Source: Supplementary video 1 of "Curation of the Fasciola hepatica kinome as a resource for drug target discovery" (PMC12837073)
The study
The authors catalogue the protein kinases of the parasitic liver fluke Fasciola hepatica, then keep immature and adult flukes in culture with small-molecule kinase inhibitors, the reference drug triclabendazole, or the solvent DMSO, and score how the worms move every 24 h for three days.

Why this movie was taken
It is one of eight example clips illustrating the motility scale (0 = no movement even after mechanical stimulation with forceps, 1 = minimal, 2 = reduced, 3 = normal movement). It shows an adult fluke; adults were collected from rat bile ducts 12 to 15 weeks after infection and cultured in RPMI-1640 with 5% chicken serum at 37 °C. The treatment and time in culture of this particular worm are not stated. Worms were viewed under a stereo microscope at 10× magnification. Single panel, with no fluorescent marker; the worm is the large brown object. No clock or scale bar is printed, and the frame interval is not given.

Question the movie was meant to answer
How much, and in what way, does this adult worm move, and where on the motility scale does it fall?

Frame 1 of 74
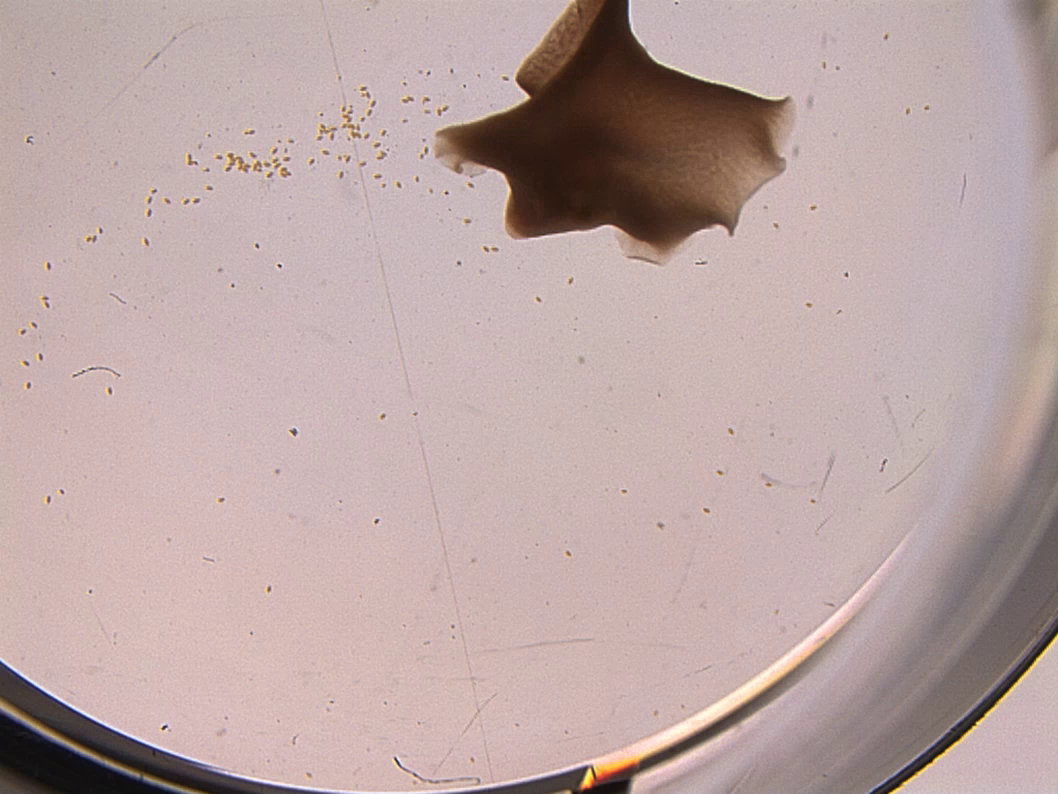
The adult liver fluke moves without a rigid skeleton. Layers of circular, longitudinal and diagonal muscle lie beneath its syncytial tegument, dorsoventral fibres cross the body, and all of them work against the fluid-filled parenchyma. Paired cerebral ganglia and nerve cords coordinate them, so that a healthy fluke lengthens, shortens and ripples its flat, leaf-like body, with two suckers for anchorage. Kinases act in muscle contraction, neural signalling and tegument upkeep, so motility serves as a whole-animal readout of kinase inhibition, although it cannot say which tissue failed. This clip asks how much of that motor output remains.

Here the fluke is far from a flat leaf: its margin is drawn into points separated by concave bays, thin translucent edges curl over, and the body narrows and folds where it leaves the field. Muscle shortening that differs from place to place would produce this shape, but one frame cannot separate an active contraction from a fixed contracture or passive folding. The dense interior is probably stacked gut, vitelline and reproductive tissue, thickened by folding. The small oval bodies strewn beside it are most likely its eggs, which shows it was reproductively mature but not that it is laying now. Its motility score must wait for later frames.

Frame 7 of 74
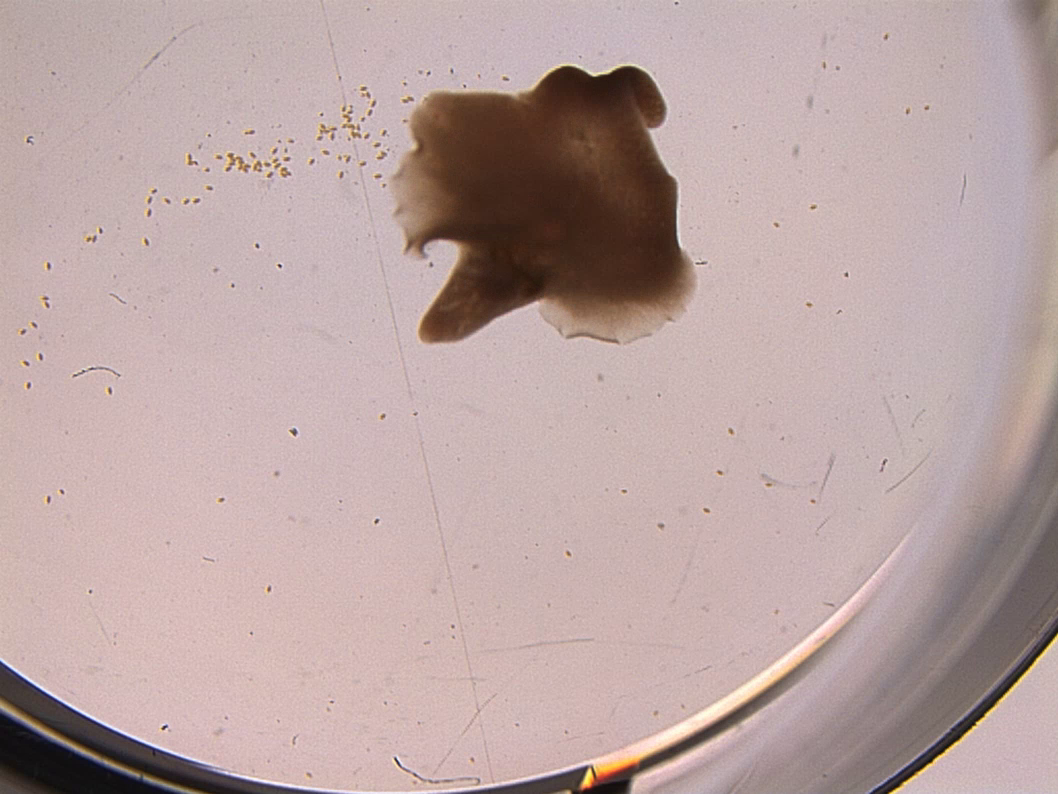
The fluke is actively reshaping itself, with different body regions shortening and extending at the same time, and it ends the interval by lunging forward, so its pointed outline was not a fixed contracture. The drawn-out side opposite the eggs pulls in, and fine wrinkles cross its surface, probably tegument buckling over shortening muscle. Meanwhile the margin nearest the eggs spreads into a scalloped fan, a blunt lobe below it lengthens, and the narrow part that left the field draws back and curls over. Contraction in one region probably pushes parenchymal fluid and tissue into relaxed neighbours, while dorsoventral fibres may help flatten the spreading edges.

The eggs hold their positions, so neither dish movement nor bulk flow explains the change, and no forceps are in view. The reshaping slows midway but does not stop. In the last step it surges, and the whole body shifts in the direction the blunt lobe points by about a fifth of its length. Muscle and at least some neural drive therefore still work, which rules out a score of 0. Whether this is reduced or normal motility depends on whether it is sustained.

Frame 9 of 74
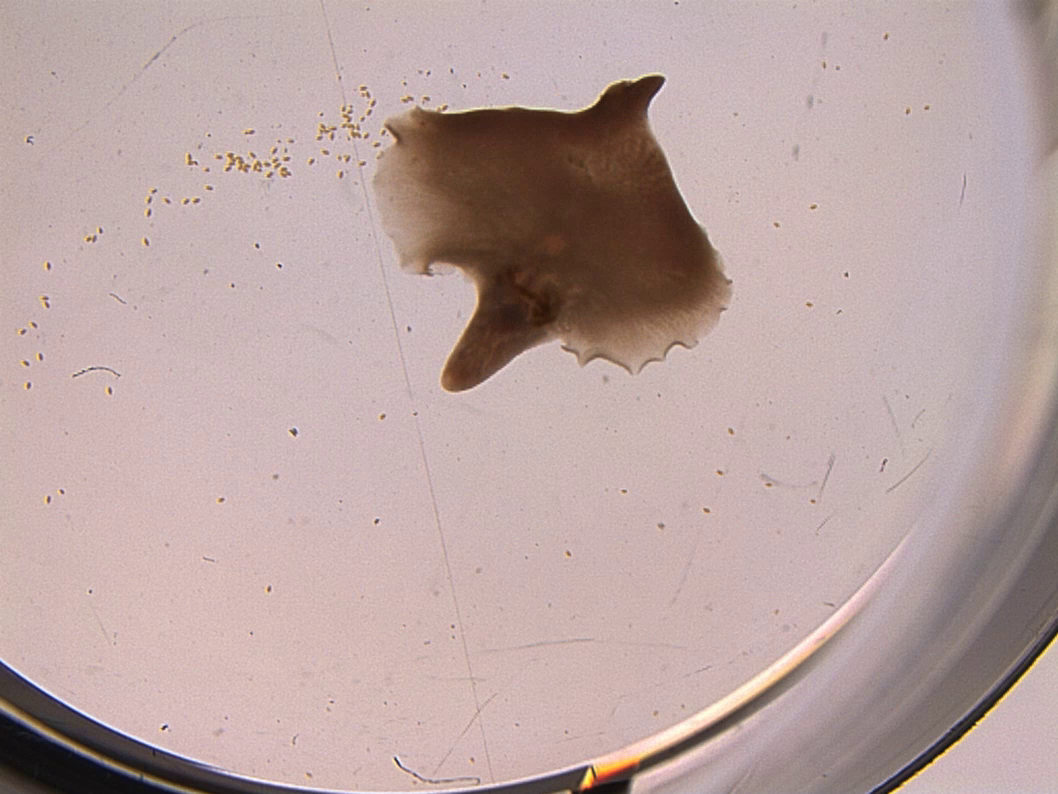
The fluke keeps moving, now opening out and advancing rather than bunching up. Its curled narrow end unrolls and reaches outward, then shortens to a small point, while the blunt lobe opposite it pushes further from the eggs. Both broad margins beside that lobe spread, and the body transmits more light. Muscle on the folded side has probably relaxed and shortened elsewhere, flattening tissue that had been stacked up, though some of the narrow end's shortening could be tilt.

The layout suggests that the blunt lobe is the cephalic cone, flanked by the body's shoulders, and that the narrow end is the tail. The dark, folded mass emerging at the lobe's base would fit an egg-filled uterus. A darker, roundish patch directly in front of it lies where the ventral sucker should be, although its rim is not sharp enough to be certain. The shoulder rim furthest from the eggs scallops more sharply, perhaps as uneven contraction puckers its thin edge. Continued movement at both ends and margins, without visible prodding, argues against a score of 1; 2 and 3 remain open.

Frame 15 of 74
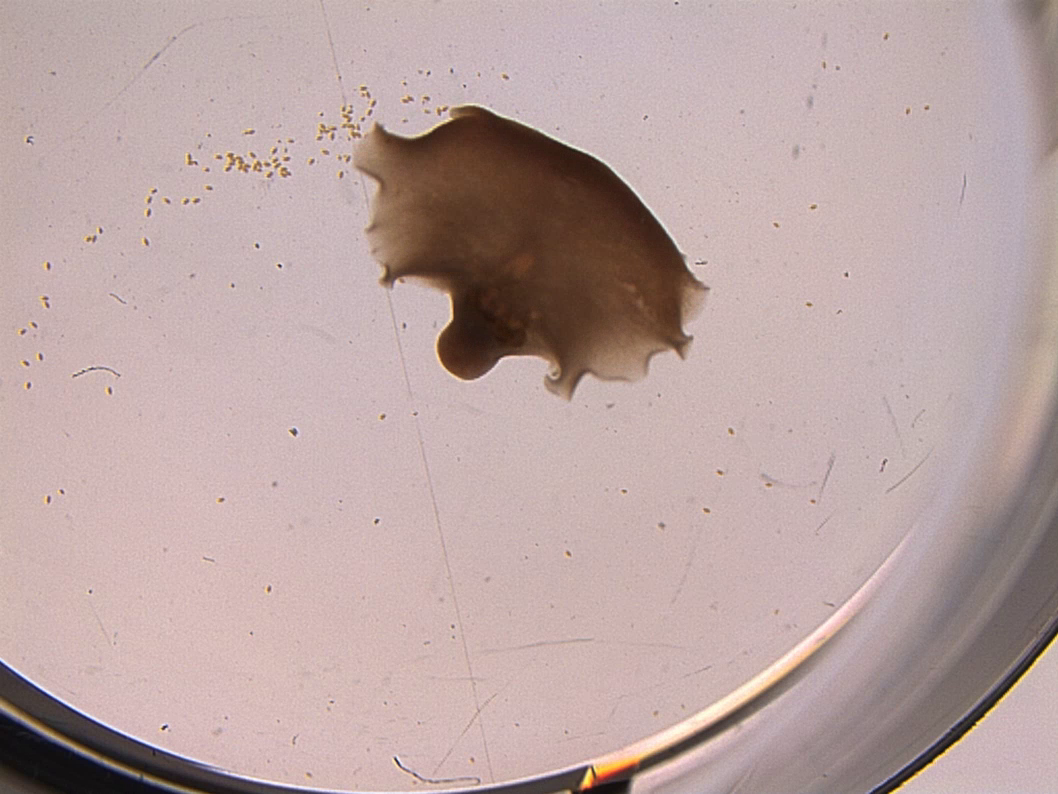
The fluke now shortens from both ends in sequence: the presumed tail goes first, then the cephalic cone. The tail's point collapses to a blunt knob and disappears into a smooth, dark arch while the cone is still extended. That dense rim suggests the tail has curled over or under the body as well as contracting, so folding has returned at this end.

The cone then shortens and swells into a round bulb, fastest at the end of the interval. Longitudinal muscle probably contracts while circular muscle relaxes, pushing a nearly constant volume outward. Its tip backs up only slightly while the midbody shifts toward it, as if the body were being drawn forward; oral sucker attachment could do this, but none is visible. The dark mass at the cone's base briefly resolves into loops, strengthening its reading as uterus.

Both shoulder margins also curl into sharper points. Such regional, staggered and unprompted activity fits 2 or 3, leaning toward 3 if it persists.

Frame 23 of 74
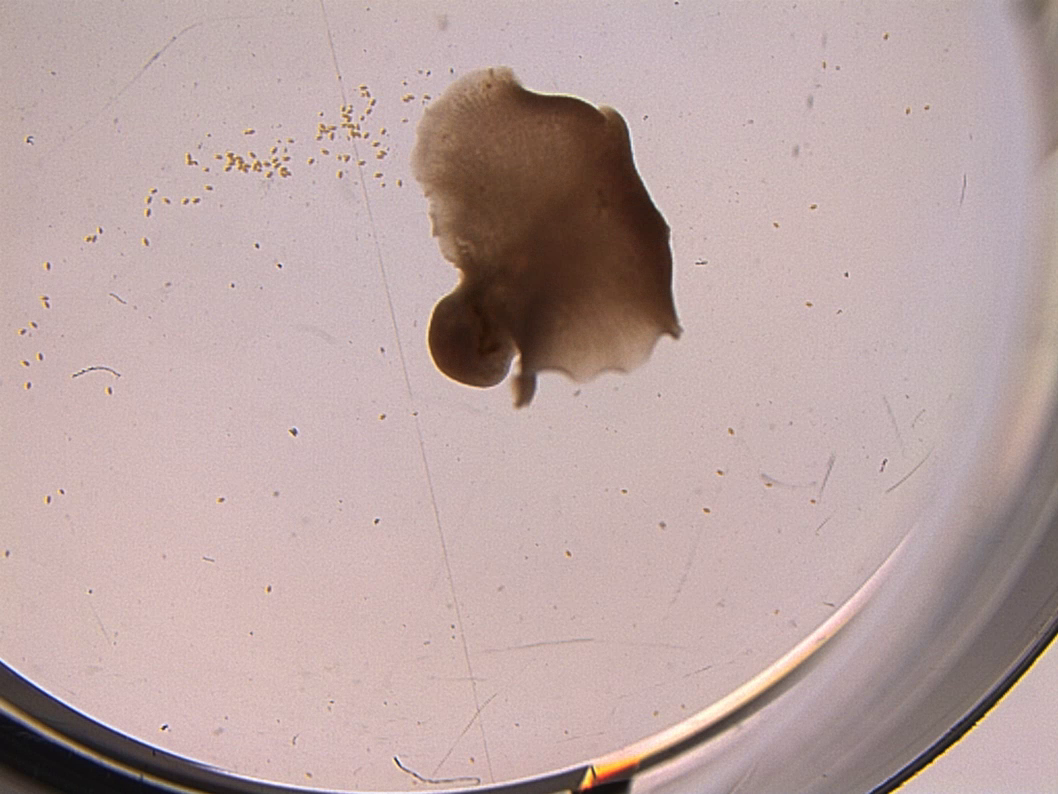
The fluke now turns its body about a nearly stationary cephalic cone, while the two shoulders perform different movements. The shoulder beside the eggs first relaxes its curled points and spreads into a thin, smooth lobe with fine lines running to its edge, probably muscle bundles or tegument folds. It then swings tailward, fastest at the end, and uncovers eggs that were probably beneath it. The opposite shoulder draws in toward the cone, and its inner corner rolls into a dark spike continuous with a fold running into the body.

Meanwhile the cone swells further. The dark loops formerly at its base come to lie within the bulb, with the round dark patch in front of them, so tissue, probably including uterus and ventral sucker, has been drawn or pushed forward. Asymmetric shortening of muscle could turn the body this way, with either sucker as the pivot. The ventral sucker becomes a good candidate, because the patch stays put once it is inside the bulb, though no attachment is visible.

Neighbouring eggs barely shift, so the turn is not drift. Sustained, unprompted and asymmetric movement strengthens the case for 3, although the worm still travels little.

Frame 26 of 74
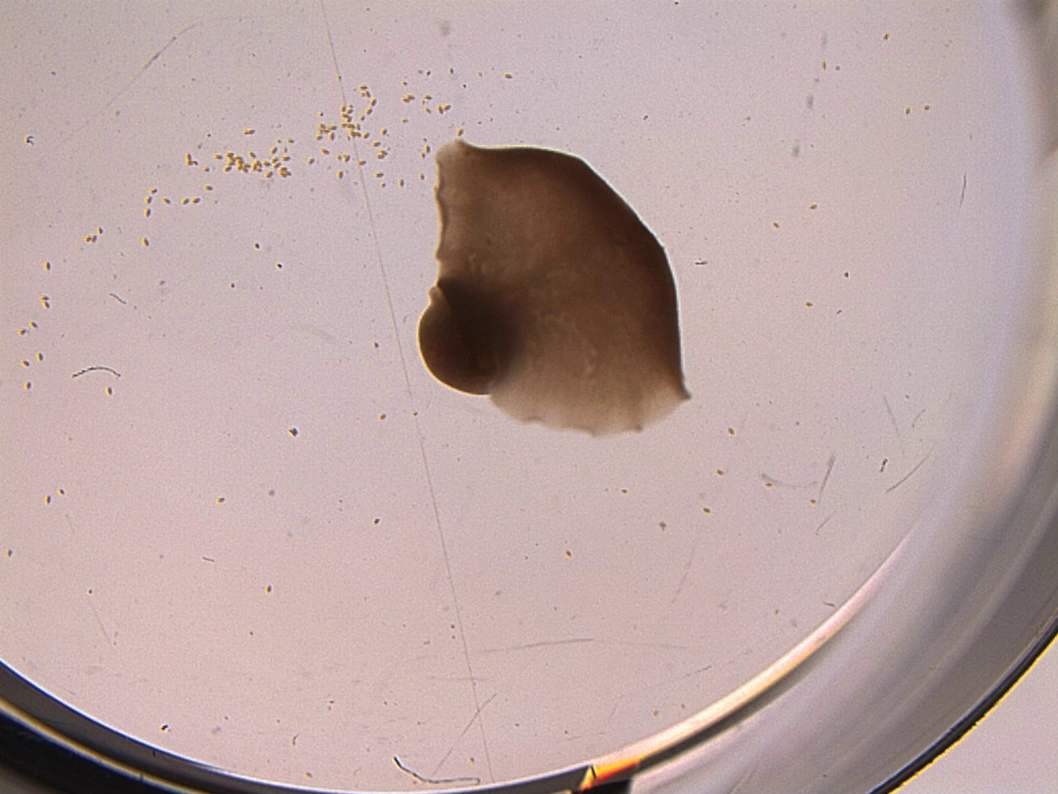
The fluke completes its turn by exchanging roles between its two shoulders, then folds its body over or under the cephalic cone. The shoulder beside the eggs, lately relaxed and smooth, pulls in and puckers into small scallops, exposing more eggs that were probably beneath it. The opposite shoulder expands, and its rolled spike unfurls and flattens into the margin, so the spike was a reversible curl, not a fixed contracture. Longitudinal and diagonal muscle probably shorten on one side while the other relaxes, with parenchymal fluid helping to spread it.

At the end, the body shifts toward the nearly stationary cone and closes the notch between them. The dark area at the cone's base is therefore largely overlapping tissue, which hides the presumed uterine loops and the round patch in front of them. A body that moves around a fixed bulb again fits anchorage by a sucker, either the oral one at the tip or the presumed ventral one inside the bulb; gripping itself is not visible.

The folded tail end stretches into a smooth arch but does not re-extend. The alternating, coordinated output still favours 3.

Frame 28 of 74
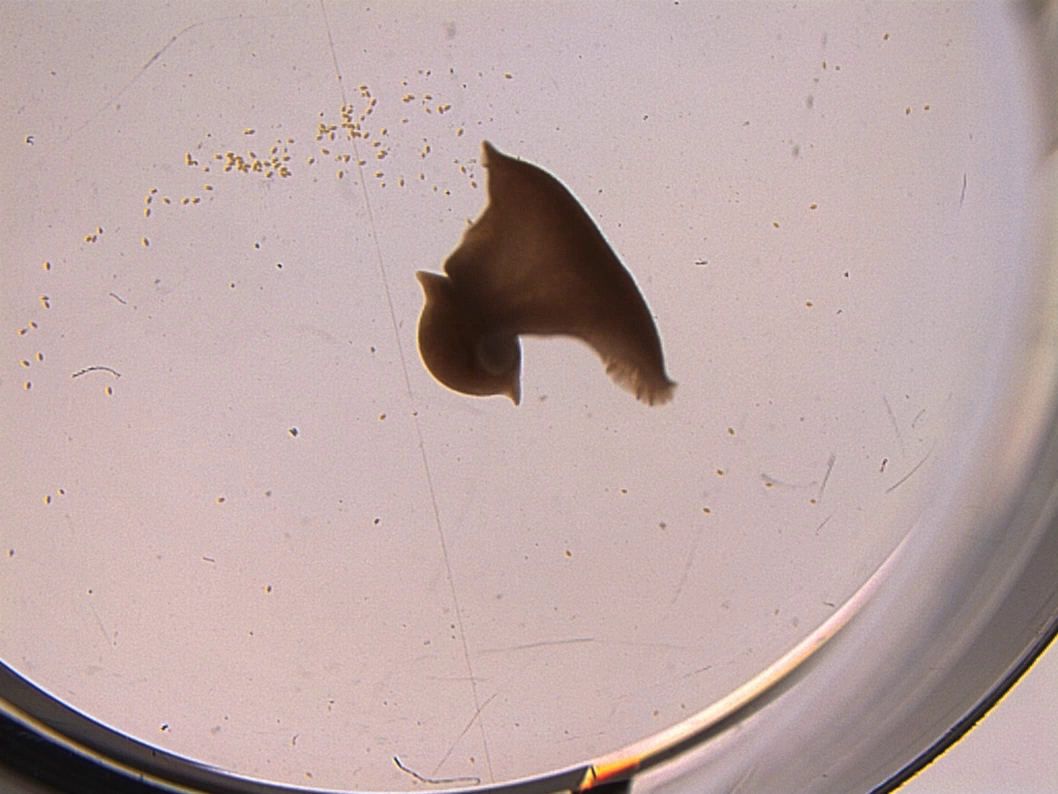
The fluke pulls nearly its whole body together in one strong contraction, most of it in the last step. The margin opposite the eggs, just spread thin and overlapping the cephalic cone, withdraws and gathers into a small frilled fan, reopening the gap beside the cone. The egg-side margin draws in to a point and uncovers more eggs, while the folded tail-end arch moves inward. The body's outline loses more than a third of its area and darkens, so its tissue has probably thickened or folded as longitudinal and circular muscle shorten together, leaving the thin rim to pleat.

The cone's outer edge stays put. A small pointed horn emerges on each side of it from beneath the retreating body. Their paired position beside the cone suggests the front corners of the shoulders, rolled into spikes, rather than parts of the cone. A faint pale ring shows for this one frame where the withdrawn edge meets the cone. It is more likely a rolled margin seen end-on than a sucker, as it lies behind the round patch that better fits the ventral sucker.

Going from a broad sheet to a narrow, bowed body so abruptly takes widespread, coordinated muscle recruitment. With no forceps in view, this further supports a score of 3.

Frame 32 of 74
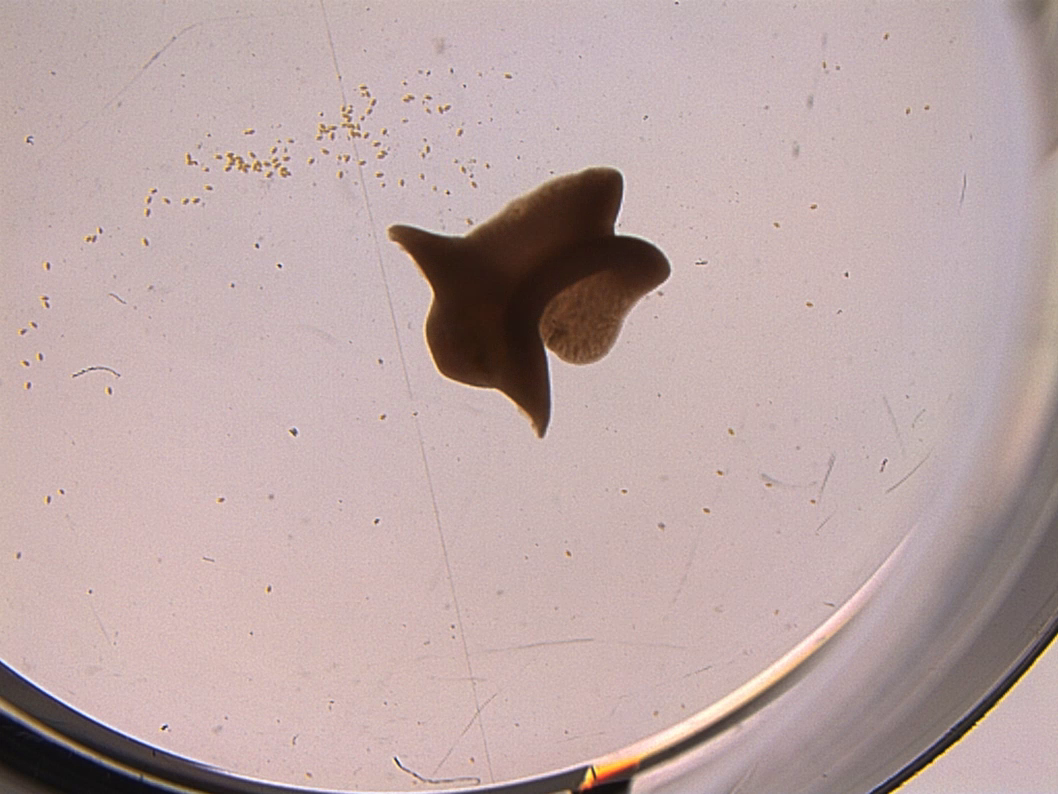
The fluke breaks out of its bowed contraction by folding its body while regions of the margin relax and shorten independently. Most of this happens in the first step: the smooth tail-end arch buckles inward to a notch, and the pleated fan opposite the eggs spreads into a broad, thin lobe. Once stretched, the lobe shows fine branching texture, probably vitelline follicles or gut branches. Over the following frames it shrinks more gradually as its edge draws in, perhaps through muscle shortening along the rim, although rolling under the dark fold beside it would also reduce its visible area.

The egg-side corner of the body briefly exposes a translucent flap, then shortens to a blunt end. Meanwhile, the horns on either side of the cephalic cone lengthen steadily while their bases broaden, and the faint ring is gone. Paired outgrowths flanking a central bulb fit shoulders rolled to points better than they fit the cone itself, so the bulb remains the likely head end. Its outer edge hardly moves, which still fits sucker anchorage.

Rapid refolding followed by sustained, local reshaping still favours a score of 3, despite little net travel.

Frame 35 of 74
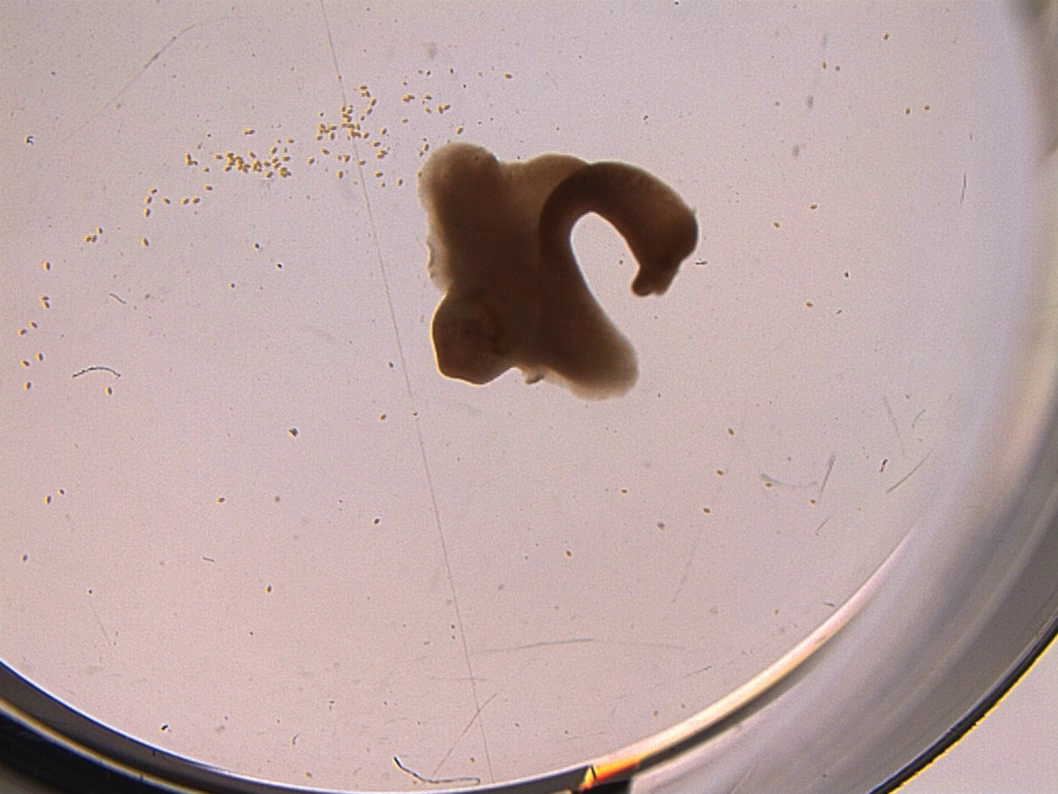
The fluke unfolds its front while reshaping its rear into a mobile hook. Both horns blunt first, then spread into broad, paler lobes as their curled margins open, probably because contracted muscle relaxes and parenchymal fluid and tissue refill them. This strongly supports reading the horns as rolled shoulders. The rounded bulb left between them, its outer edge almost stationary, regains dark loops at its base that fit the egg-filled uterus.

The thin lobe on the far side is therefore probably the hind body, doubled back, rather than a shoulder. It stays broad at first, then narrows abruptly and darkens, its tip puckering. Inrolled margins and transverse shortening could both do this. The hook finally swings its tip away from the body, probably by uneven longitudinal contraction. Relaxation in front alongside contraction and bending behind, with no forceps in view, shows well-coordinated regional control and strengthens a score of 3.

